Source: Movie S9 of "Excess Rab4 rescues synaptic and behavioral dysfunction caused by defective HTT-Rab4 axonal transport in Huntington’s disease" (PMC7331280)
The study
The authors use live Drosophila larvae, mouse brain extracts and human iPSC-derived neurons to ask which vesicles HTT is found on in axons, which proteins and motors go with them, and what pathogenic HTT does to their transport.

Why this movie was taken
It is one of a set of two-colour movies comparing pairs of tagged proteins. It films segmental nerve axons in a freshly dissected third-instar female larva expressing Rab4-mRFP (red) and Rab11-GFP (green, a recycling endosome marker). Both channels were recorded simultaneously through a beam splitter on a widefield fluorescence microscope and merged in one panel; yellow means red and green overlap. By the methods, 150 frames at 500 ms exposure, about 75 s. No clock is printed. The white scale bar has no stated length, and which side faces the cell bodies is not stated. The authors added a yellow arrow; its target is not explained.

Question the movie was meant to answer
How do the Rab4 and Rab11 signals move in larval axons, and how do their positions and movements relate to each other?

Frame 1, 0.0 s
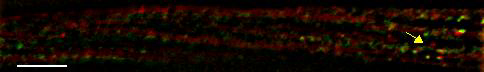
A larval segmental nerve bundles motor and sensory axons that carry membrane cargo between cell bodies and distant terminals. In these axons, microtubules are known to lie mostly plus-end out, so kinesins haul vesicles outward and dynein brings them back. Rab4 and Rab11 are small GTPases that, when GTP-bound, sit on membranes and recruit effectors, including motor adaptors. In other cells Rab4 marks fast recycling from early endosomes and Rab11 the slower recycling-endosome route, and the two can occupy neighbouring domains of one endosome. The movie tests whether axonal carriers bear one Rab or both, and whether the two travel together.

At the start, both proteins are already distributed along the nerve. Rab4-mRFP forms long streaks parallel to the axons, probably a mix of cytosolic protein and crowded vesicles, with some brighter spots, while Rab11-GFP is more punctate. Near the arrow, some compact puncta carry both signals, others are mainly one, and one pair sits side by side, slightly offset. This suggests partly shared, partly separate compartments. However, widefield blur can merge vesicles in stacked axons, and the sharper puncta at this end may simply be better focused. One frame cannot reveal which carriers move, so joint movement would be the stronger evidence for a shared vesicle.

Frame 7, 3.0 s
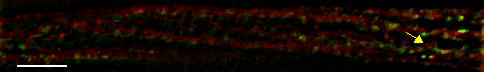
Most Rab-bearing compartments stay parked over these three seconds, while a few move along their axons. Just below the arrow, two neighbouring puncta carrying both Rab4 and Rab11 shift together away from the sharply punctate end of the nerve. The trailing one makes a quick early step, then slows, narrowing the gap between them without merging. Nearby bright puncta hold their places, so this is not whole-nerve drift.

Each moving punctum keeps both signals, which supports the two Rabs sharing a carrier better than overlap in a still frame does. In the trailing punctum Rab4 lies toward the punctate end, but in the parked pair it lies on the other side, so a uniform channel misalignment cannot explain both. Adjacent domains or two abutting vesicles remain possible.

Transport also runs the other way. In the uppermost strand a Rab4-rich body with little Rab11 covers about half the scale bar toward the punctate end, and a fainter Rab11-bearing punctum near the nerve's lower edge creeps in that direction too. These may be under the opposing motor, though kinesin and dynein cannot be assigned without knowing where the cell bodies lie. The parked compartments may be paused or tethered.

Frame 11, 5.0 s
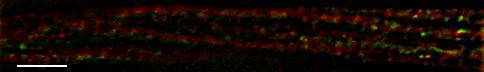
The two paired carriers below the arrow keep creeping in the same direction, away from the punctate end, but the leader loses speed: the pair covers only about a twentieth of the scale bar in two seconds. Their spacing stays nearly constant until about 4.5 s, then begins to close as the trailer advances again. A shared constraint, such as a crowded axon or common tether, could slow both, though two motors stalling independently would look the same. Both puncta still carry both Rabs, but the leading one is richer in Rab11 and the trailing one in Rab4, consistent with carriers holding different proportions of the two.

In the uppermost strand the Rab4-rich body keeps running the opposite way, covering about a third of the scale bar while gaining no clear Rab11. It moves far faster than the mixed pair, so some Rab4 travels on a separate, more mobile carrier. The fainter Rab11-bearing punctum near the lower edge also continues toward the punctate end. Isolated Rab4-rich and Rab11-rich spots stay parked, as does the offset bright pair. Immobility therefore does not belong to one Rab; those compartments may be tethered or lack engaged motors.

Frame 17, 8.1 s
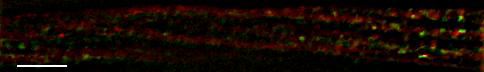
The paired carriers slow almost to a stop and close up on each other. Between about 5.5 and 6.0 s the gap between the Rab11-richer leader and the Rab4-richer trailer disappears. For the next two seconds they form one elongated body that barely advances. The trailer probably caught up with a nearly stalled leader, as if both met the same obstruction or tether. Rab4 and Rab11 still often favour opposite ends of the body, though the pattern varies. This fits abutting vesicles better than fusion with full mixing, but widefield blur cannot settle it.

In a neighbouring axon strand, a long, thin stretch carrying mainly Rab11 becomes patchier, which could be vesicles separating, a tubule breaking up, or a focus change. A mixed punctum in that strand, ahead of the pair, still creeps away from the punctate end by almost a tenth of the scale bar. The Rab4-rich runner in the uppermost strand covers about half the bar the opposite way, still with almost no Rab11, so traffic flows both ways at very different speeds. Elsewhere, Rab4-rich, Rab11-rich and mixed compartments stay parked. Carrying both Rabs therefore does not ensure that a compartment moves.

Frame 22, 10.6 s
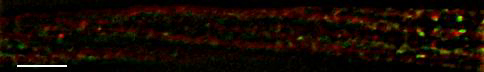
The joined pair below the arrow makes almost no headway, but it compacts. Its Rab11-richer leading end edges forward only slightly, while the Rab4-richer trailing end draws in by roughly a tenth of the scale bar, gradually at first and most clearly after 9.6 s. The stalled state therefore continues: the leader is probably still held while the trailer presses up against it. Rab4 and Rab11 overlap more by 10.6 s, which would fit closer packing or partial mixing of two compartments, although tilting or a small focus change could also shorten the body.

Around it, the Rab4-rich spot, the Rab11-rich spots and the offset bright pair keep their places, suggesting pauses or tethering lasting longer than these few seconds. An isolated mixed punctum midway along the nerve stays put, then flattens and dims after 9.6 s. Both signals weaken together without a departing carrier, so it more likely left focus than lost its Rabs.

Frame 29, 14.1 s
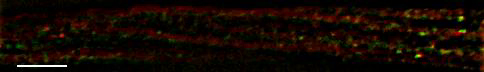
The joined pair below the arrow creeps on in its original direction, covering only about a twelfth of the scale bar, then slows again. Rab11 again dominates the leading end and Rab4 the trailing end by 13.1 s. The greater overlap at 10.6 s was therefore temporary, which weakens the idea of mixing and better fits two abutting vesicles or stable domains on one carrier. This halting advance suggests a motor that is still engaged but working against a tether or obstruction.

Above it, a Rab4-rich spot that sat against the Rab11-rich compartment leaves. It moves almost a fifth of the scale bar away from the punctate end, dimming as it goes, while the Rab11-rich compartment stays where it was. The two were therefore neighbours rather than one endosome.

In an upper strand, a punctum carrying both Rabs travels the opposite way, over a fifth of the bar toward the punctate end, so mixed carriers can be driven in either direction. The bright offset pair stays parked. The isolated mixed punctum midway along the nerve becomes compact again in the same place, with both Rabs, supporting the earlier inference that it had left focus rather than lost them.

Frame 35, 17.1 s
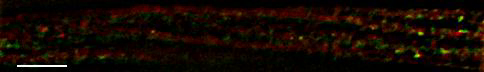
The joined pair near the punctate end stays stalled. Rab11 still favours its leading side and Rab4 its trailing side for much of the interval, although the body looks more mixed by 17.1 s. A motor working against an obstruction, or a firm tether, would both fit.

The clearest travel is far along the nerve, where a small punctum creeps farther from that end, covering roughly a tenth of the scale bar in three seconds. Its fairly steady advance resembles slow motor-driven transport with drag more than the pair's stop-and-go motion. Rab4 becomes more evident in it, but it runs beside a Rab4-rich strand, so recruitment cannot be inferred.

Above the joined pair, the Rab11-rich compartment rounds up by 14.6 s, then holds its place and carries more overlapping Rab4 by 17.1 s. A persistent Rab4-rich patch sits beside it. Because both stay put, overlap here could be adjacency rather than a shared carrier. The bright offset pair and the midway mixed punctum remain parked.

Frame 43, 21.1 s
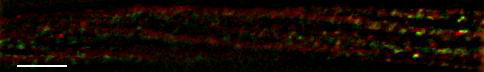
Several small carriers bearing both Rabs are now travelling, most of them away from the punctate end. The clearest run is in the strand above the joined pair, where a mixed carrier covers about two-fifths of the scale bar. Near 19 s it draws level with the slowly creeping Rab11-rich compartment, sits against it for about a second, then goes on ahead. The two do not fuse, and the passer keeps moving where its neighbour hardly does, so a stalled compartment need not block its axon, if they share one.

Between the midway punctum and the punctate end, two mixed puncta creep along neighbouring paths, each covering almost a fifth of the bar, mostly between 17.6 and 20.6 s. Nearby Rab4-rich and Rab11-rich patches do not follow, which strengthens the case that these two Rabs share carriers. The small punctum far along the nerve covers over a quarter of the bar but dims and looks less Rab4-rich. Its earlier Rab4 gain therefore probably reflected the strand beside it or focus, not recruitment.

Traffic the other way continues: a mixed punctum in an upper strand and a Rab11-rich one near the nerve's lower edge both creep toward the punctate end, so motors of both polarities are probably working. The joined pair, offset pair and midway punctum barely move.

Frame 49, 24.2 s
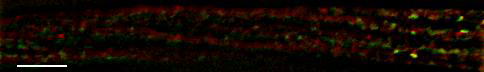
Carriers bearing both Rabs keep moving away from the punctate end, each at its own pace. The one that passed the Rab11-rich compartment covers about another third of the scale bar, then slows at a stationary mixed patch ahead. Farther along, the leader of the two slow puncta covers about a fifth in uneven steps. It dims near 22 s and looks Rab11-rich before appearing mixed again, so focus or the Rab4-rich material beside it probably affects the apparent ratio. The mixed spot behind it stays in place, so the pair does not behave like a coupled convoy.

Near the punctate end, the joined pair creeps by about a twentieth of the bar. In the strand above, the Rab11-rich compartment, which had only inched along, speeds up and covers roughly a tenth, mostly after 22.1 s. Its slow state was therefore reversible, favouring a temporary hold over permanent anchoring.

In the uppermost strand a Rab4-rich body with little Rab11 runs the opposite way, steadily covering about half the bar. It moves faster than any of the mixed carriers, which suggests a separate Rab4 carrier under the opposing motor. The offset pair, midway punctum and an isolated Rab4-rich spot stay put, which argues against whole-nerve drift.

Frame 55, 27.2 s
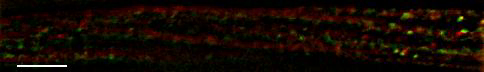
The joined body near the punctate end comes apart. From about 24.7 s, one part pulls away from that end, covering roughly a quarter of the scale bar fairly steadily, while the other stays where it was. The traveller is the Rab4-richer part and the one left behind the Rab11-richer, the same two compositions that met at about 6 s, when the Rab11-richer one was in front. The simplest reading is that the Rab4-richer carrier slipped alongside its stalled neighbour and overtook it, moving slightly sideways within the nerve as it passed. Keeping their separate Rab balances through some 18 s of contact argues against fusion and against one endosome dividing; both parts still carry both Rabs. A Rab4-rich patch also advances beside the traveller, as an attached domain or a neighbour.

In the strands above, the Rab11-rich compartment, now overlapping more with Rab4, creeps the same way by about a twelfth, and a larger mixed body by about a quarter. That body formed near 24 s where several puncta drew together, so it may be several carriers. In the uppermost strand the Rab4-rich runner continues toward the punctate end, covering about half the bar. The offset pair, the midway punctum and the mixed punctum just ahead of the traveller remain parked.

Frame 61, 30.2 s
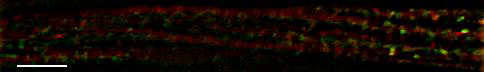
The freed Rab4-richer carrier slows when it meets the mixed punctum ahead. It covers about a tenth of the scale bar in the first second, closes the gap by 28.2 s, and then the two creep on together by roughly a tenth over two seconds. From about 29 s they look stacked across the strand, both carrying Rab4 and Rab11. They may be jostling past each other, pressed together at a narrow or crowded spot, or lying abreast in neighbouring axons, so fusion is not shown. The Rab4-rich patch follows the traveller in, then fades from its trailing side by 30.2 s, through merging, overlap or defocus.

In the strand above, the Rab11-rich compartment, still with overlapping Rab4, now moves steadily the same way, about a seventh of the scale bar. This continuous run supports motor engagement after a reversible hold. In the uppermost strand the Rab4-rich runner, compact near 28.7 s, covers about half the bar toward the punctate end. Opposed runs in one nerve fit motors of both polarities, here on carriers of different Rab content. The part left behind, the offset pair and the midway punctum stay parked.

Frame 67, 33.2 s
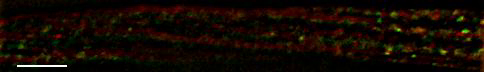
Carriers with different Rab content now cross in opposite directions in the uppermost strands. A carrier bearing both Rabs runs steadily away from the punctate end, covering over a quarter of the scale bar. In the strand below, a Rab11-rich carrier goes the same way more slowly, about a sixth of the bar, and is overtaken. Coming the other way, the Rab4-rich runner covers almost half the bar and passes them at about 31 to 32 s. Their signals bridge briefly there and then separate, so that contact was probably crossing rather than fusion. The runner leaves with no lasting gain of Rab11, so it is a separate carrier. The faster mixed carrier looks more Rab11-rich at the end, though focus could explain this.

The restarted Rab11-rich compartment advances about a twelfth of the bar, then slows after 32.2 s as it nears a stationary mixed patch, again suggesting local obstruction. The stacked pair creeps on still stacked, and the part left behind inches the same way, so its hold was not permanent. The offset pair's bright Rab11-rich part stays parked, excluding whole-nerve drift.

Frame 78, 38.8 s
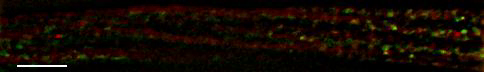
Most Rab-bearing compartments are nearly stalled over these five and a half seconds, while a few keep moving. In the half of the nerve beyond the midway punctum, a small punctum carrying both Rabs leaves a pause and covers about two-fifths of the scale bar away from the punctate end. It dims after 36.2 s but can still be followed, so the fading is probably a focus change. In the uppermost strand a carrier with a fluctuating Rab balance advances the same way by more than half the bar. The Rab4-rich runner goes the opposite way until about 38 s, covering most of a bar toward the punctate end before it is lost among brighter compartments.

The restarted Rab11-rich compartment inches forward until about 36.2 s, then stops beside the stationary mixed patch, strengthening the case for local obstruction or shared tethering there. The stacked pair barely advances, and the part left behind slows.

The offset pair stays parked, its Rab4-rich patch compact and still displaced from Rab11, which fits neighbouring compartments or domains. In the strand above, an elongated parked body shows a mixed end and a Rab11-rich end that become more distinct by 38.8 s, though without sustained separation.

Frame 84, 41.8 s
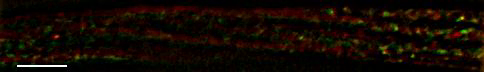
A few carriers bearing both Rabs restart or keep running away from the punctate end while most compartments stay stalled. In the uppermost strand, a carrier advances fairly steadily by about a third of the scale bar. It looks Rab11-rich at first, more mixed near 41 s, and by 41.8 s has adjacent Rab11-rich and Rab4-rich parts. That fluctuation more likely reflects focus or shifting overlap than Rab exchange. The mixed punctum far along the nerve covers almost a third of the bar.

In the strand below the uppermost, an obliquely elongated mixed body resolves into two puncta. The leading one creeps on by about a sixth of the bar, faster after 40.8 s. The other stays, stretches along the axon and dims. Both carry both Rabs, so this could be two abutting carriers parting or one endosome dividing, with only one portion engaging effective motors.

The isolated Rab4-rich spot far along the nerve gains overlapping Rab11 signal, its Rab11 roughly doubling while Rab4 stays strong. A Rab11-bearing carrier may have stopped against it, or Rab11 may have been recruited. The offset pair and midway punctum stay put, while a mixed body comes in from the punctate end toward the pair.

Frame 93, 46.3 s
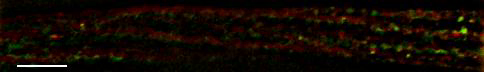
Several carriers bearing both Rabs now run at once away from the punctate end, which fits motors of one polarity becoming productive after the long stalls. Two bodies lying side by side across the lower strand, probably the stacked pair, advance together by nearly a quarter of the scale bar at a fairly even pace. One carries both Rabs strongly and the other is Rab11-richer. Moving in step suggests a linked or mechanically coupled cargo rather than two vesicles passing, though fusion is not shown. A Rab11-rich patch behind them barely moves.

In the upper strands, a mixed punctum covers about a third of the bar and a Rab11-rich one about a quarter. The mixed punctum far along the nerve brightens, covers about a fifth and then slows beside a persistent Rab4-rich patch, as the carriers near the arrow did beside parked neighbours.

The body coming in from the punctate end reaches the parked offset pair and overlaps its Rab11-rich part, so the pair looks larger and more Rab11-rich after 44.8 s. This is a neighbour arriving rather than Rab4 being lost. The isolated Rab4-rich spot keeps its overlapping Rab11, and the midway punctum stays parked.

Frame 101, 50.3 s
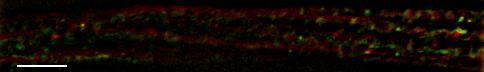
Carriers bearing both Rabs keep moving away from the punctate end, at unequal speeds. A mixed punctum in an upper strand covers nearly half of the scale bar. In the lower strands another advances about a fifth at an even pace, and a Rab11-rich one in the uppermost strand covers about a seventh, so local drag or motor engagement probably differs between axons.

The two side-by-side bodies lose step. The mixed one slips ahead by about a tenth of the bar, mostly before 48.3 s, while its Rab11-richer partner lags and blurs into the Rab11-rich material behind. This weakens the linked cargo suggested at 46.3 s; independent neighbours fit better. A Rab4-rich patch stays against the mixed body.

The body that reached the offset pair works past it, covering about a tenth of the bar, while the pair itself holds its place with Rab4 and Rab11 still offset. A moving carrier can therefore get by a parked one, on the same or a neighbouring axon. The Rab11 overlapping the isolated Rab4-rich spot falls away after about 48 s while the Rab4 stays, more like a carrier leaving than a change of identity. The midway punctum and the mixed punctum far along the nerve stay parked, excluding whole-nerve drift.

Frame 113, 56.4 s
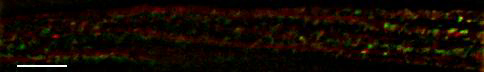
Most moving carriers still travel away from the punctate end, but in phases. In the lowest strand, a compact mixed punctum covers about a quarter of the scale bar, fastest between 51.3 and 53.4 s, then slowing almost to a halt. Both signals stay together throughout, strong support for a shared carrier. The slowdown probably reflects motors losing grip or meeting local drag.

In a strand above, the Rab11-rich compartment that stalled beside the stationary mixed patch near 36 s moves again and covers a similar distance. It overlaps the patch from around 53 s, so the two appear as one larger, Rab11-richer body until 55.4 s, then emerges on the far side as a Rab11-rich leading part with the mixed patch behind. Since the two were separate before they met, this is transient contact rather than fusion or division.

The formerly stacked mixed body edges only slightly farther from its Rab11-rich neighbour, further weakening the linked-cargo idea. The mixed punctum far along the nerve restarts after about 52 s, leaving the Rab4-rich patch and covering almost a fifth of the bar. Near the lower edge, a Rab11-rich punctum instead moves about a quarter toward the punctate end. The offset pair, midway punctum and isolated Rab4-rich spot remain parked.

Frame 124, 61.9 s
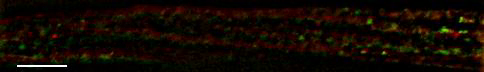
The Rab11-rich carrier that passed through the mixed patch breaks free in the upper strand near the punctate end. It covers about a third of the scale bar away from that end. It barely moves until about 58.4 s, runs fastest over the next 1.5 s, then keeps going more slowly. The mixed patch stays behind and becomes diffuse. They were already separate before they met, so this parting shows two carriers in contact, only one with productive motors, rather than one endosome dividing. Leaving slowly and then accelerating resembles release from a tether or a crowded spot. The traveller looks mixed early and more Rab11-rich later, so its Rab4 may have come partly from overlap with its neighbour.

Beside the offset pair, the mixed body that passed it edges the same way by about a sixth of the bar and looks Rab11-richer, while the pair's Rab4-rich patch stays put. They were therefore probably neighbours.

The mixed punctum far along the nerve covers over a quarter of the bar. The compact mixed punctum in the lowest strand is now stalled, still with both Rabs. The midway punctum and isolated Rab4-rich spot stay parked.

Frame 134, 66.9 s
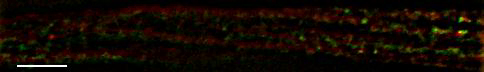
Carriers bearing both Rabs keep creeping away from the punctate end, now slowly. The compact mixed punctum in the lowest strand, stalled at 61.9 s, restarts and covers about a sixth of the scale bar, faster after 64.4 s. Rab4 and Rab11 stay together through this stop and restart, so its motors were probably paused rather than lost. The freed Rab11-rich carrier slows to about a tenth of the bar, while another in the uppermost strand covers about a fifth, again pointing to separate local drag.

Near the punctate end, the Rab11-rich body beside the offset pair advances by about a fifth, mostly after 63.4 s, and stretches along its axon. The Rab4-rich patch does not follow. It instead compacts toward the Rab11-bearing material remaining beside it, and their overlap increases. This strengthens the view that the departing body and the patch were neighbours; closer packing, merging or focus could explain the new overlap. The midway punctum and isolated Rab4-rich spot stay parked.

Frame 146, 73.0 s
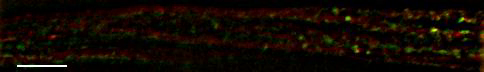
Most moving Rab-bearing carriers keep running away from the punctate end, each at its own pace. The freed carrier in the upper strand speeds up again, covering about a third of the scale bar, mostly before 71 s. It stays compact and carries both Rabs, still Rab11-richer. Its neighbour in the uppermost strand covers about a quarter. In the lowest strand, the compact mixed punctum advances about a sixth and gains on a slower mixed punctum ahead, but does not reach it. In an upper strand near the punctate end, a fainter mixed punctum goes the opposite way by about two-fifths until 70 s.

Near that end, the stretched Rab11-rich body stalls and becomes a compact mixed punctum by 73 s, perhaps as its trailing part catches up or leaves focus. The nearby Rab4-rich patch stays put while its Rab11 overlap recedes, so the closer contact at 66.9 s was not lasting fusion. The offset pair, midway punctum and isolated Rab4-rich spot remain parked.

Over the movie, repeated joint movement supports Rab4 and Rab11 sharing some carriers, while the Rab4-rich runs toward the punctate end and the parked single-Rab spots show that others stay separate. Whether the dominant direction is anterograde remains unknown.

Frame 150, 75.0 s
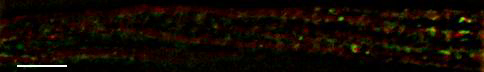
Carriers bearing both Rabs end the movie as they have mostly behaved throughout, with slow, uneven runs away from the punctate end among long-stalled neighbours. The freed carrier in the upper strand covers about an eighth of the scale bar, fastest before 74.5 s, and still carries both Rabs. Its neighbour in the uppermost strand manages about half that.

In the lowest strand, the compact mixed punctum nearly stops, so it no longer gains on the mixed body ahead. That body barely advances but rearranges: from 74 s Rab11 curves around its leading side while Rab4 strengthens on its trailing side. This could be Rab domains on one endosome or several small carriers pressed together; a tilt or focus change could also expose the separation.

Near the punctate end, the mixed punctum broadens and dims almost in place, while the Rab4-rich patch, the midway punctum and the isolated Rab4-rich spot stay parked. Rab4 and Rab11 can therefore travel together, but overlap predicts neither movement nor lasting association, and the motor responsible remains unidentified.

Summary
Larval axons carry membrane cargo along microtubules with kinesin and dynein, and Rab4 and Rab11 mark endosomal membranes that these motors can haul. Many Rab-bearing compartments stay parked while others creep, stall and restart. Transport is two-way but biased: of tracks with a clear net shift, about four in five go away from the punctate end. The opposite traffic includes two fast Rab4-rich runs in the uppermost strand (0–8 s and about 18–38 s, roughly a sixth of the scale bar per second), some mixed puncta, and a Rab11-rich punctum near the nerve's lower edge.

Two carriers below the arrow close up near 6 s and stay in contact until 24.7 s, when the Rab4-richer one, originally behind, leaves first. It slows beside a mixed punctum at about 28 s. A Rab11-rich compartment in the strand above creeps, speeds up at 22–24 s, stalls beside a mixed patch near 36 s, passes it by 56 s and is still moving at 75 s. Parked neighbours exclude whole-nerve drift. Local drag, tethers and intermittently engaged motors probably explain the halting runs.

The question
The movie answers this partly. Rab4 and Rab11 share some moving carriers: both signals stay together through the run at 51–56 s, the stall by 61.9 s and the restart by 66.9 s in the lowest strand, and a small punctum far along the nerve keeps both through two pauses between about 7 and 69 s. Label bleed-through is unlikely to explain this, because in the authors' Rab4 and Rab3 movie most bright puncta show one label, whereas nearly all the brightest puncta here show both. Faint puncta look mixed in both movies, so they are weak evidence. Sharing is incomplete: the fast Rab4-rich runs carry little Rab11, and an isolated Rab4-rich spot stays parked, with only passing Rab11 overlap at 39–48 s. Overlap does not predict movement, since mixed puncta also stay parked. Blur and stacked axons prevent a reliable count. In other larval axons, Rab4 vesicles move both ways (PMC13070254); without knowing where the cell bodies lie, direction and motor remain unassigned here.

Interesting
1. Carriers meet, stay in contact and part with their identities kept. The pair joined at 6 s separates at 24.7 s with the same two Rab balances but in swapped order, and other carriers pass slow or parked compartments near 19 s and 53–59 s. This favours overtaking over fusion or division. I am fairly confident of the passing, but not whether it occurs within one axon. Super-resolution imaging with sparse single-axon labelling and marked microtubules would test it.

2. The fastest clear runs carry Rab4 with little Rab11 and go toward the punctate end, while mixed carriers mostly creep the other way. Separate Rab4 vesicles may engage the opposing motor. I am confident of the runs, but two are too few to link direction to Rab content. More movies with known nerve orientation, and reduced kinesin or dynein, would test it.

3. Slow or stalled compartments restart, including the Rab11-rich one at 22–24 s and again after its stall near 36 s, and the punctum far along the nerve at about 33 and 52 s. Several stalls happen beside stationary compartments. This suggests reversible tethering or local obstruction. I am confident of the restarts, but unsure of the mechanism. Imaging tagged motors and microtubule ends during pauses would test it.

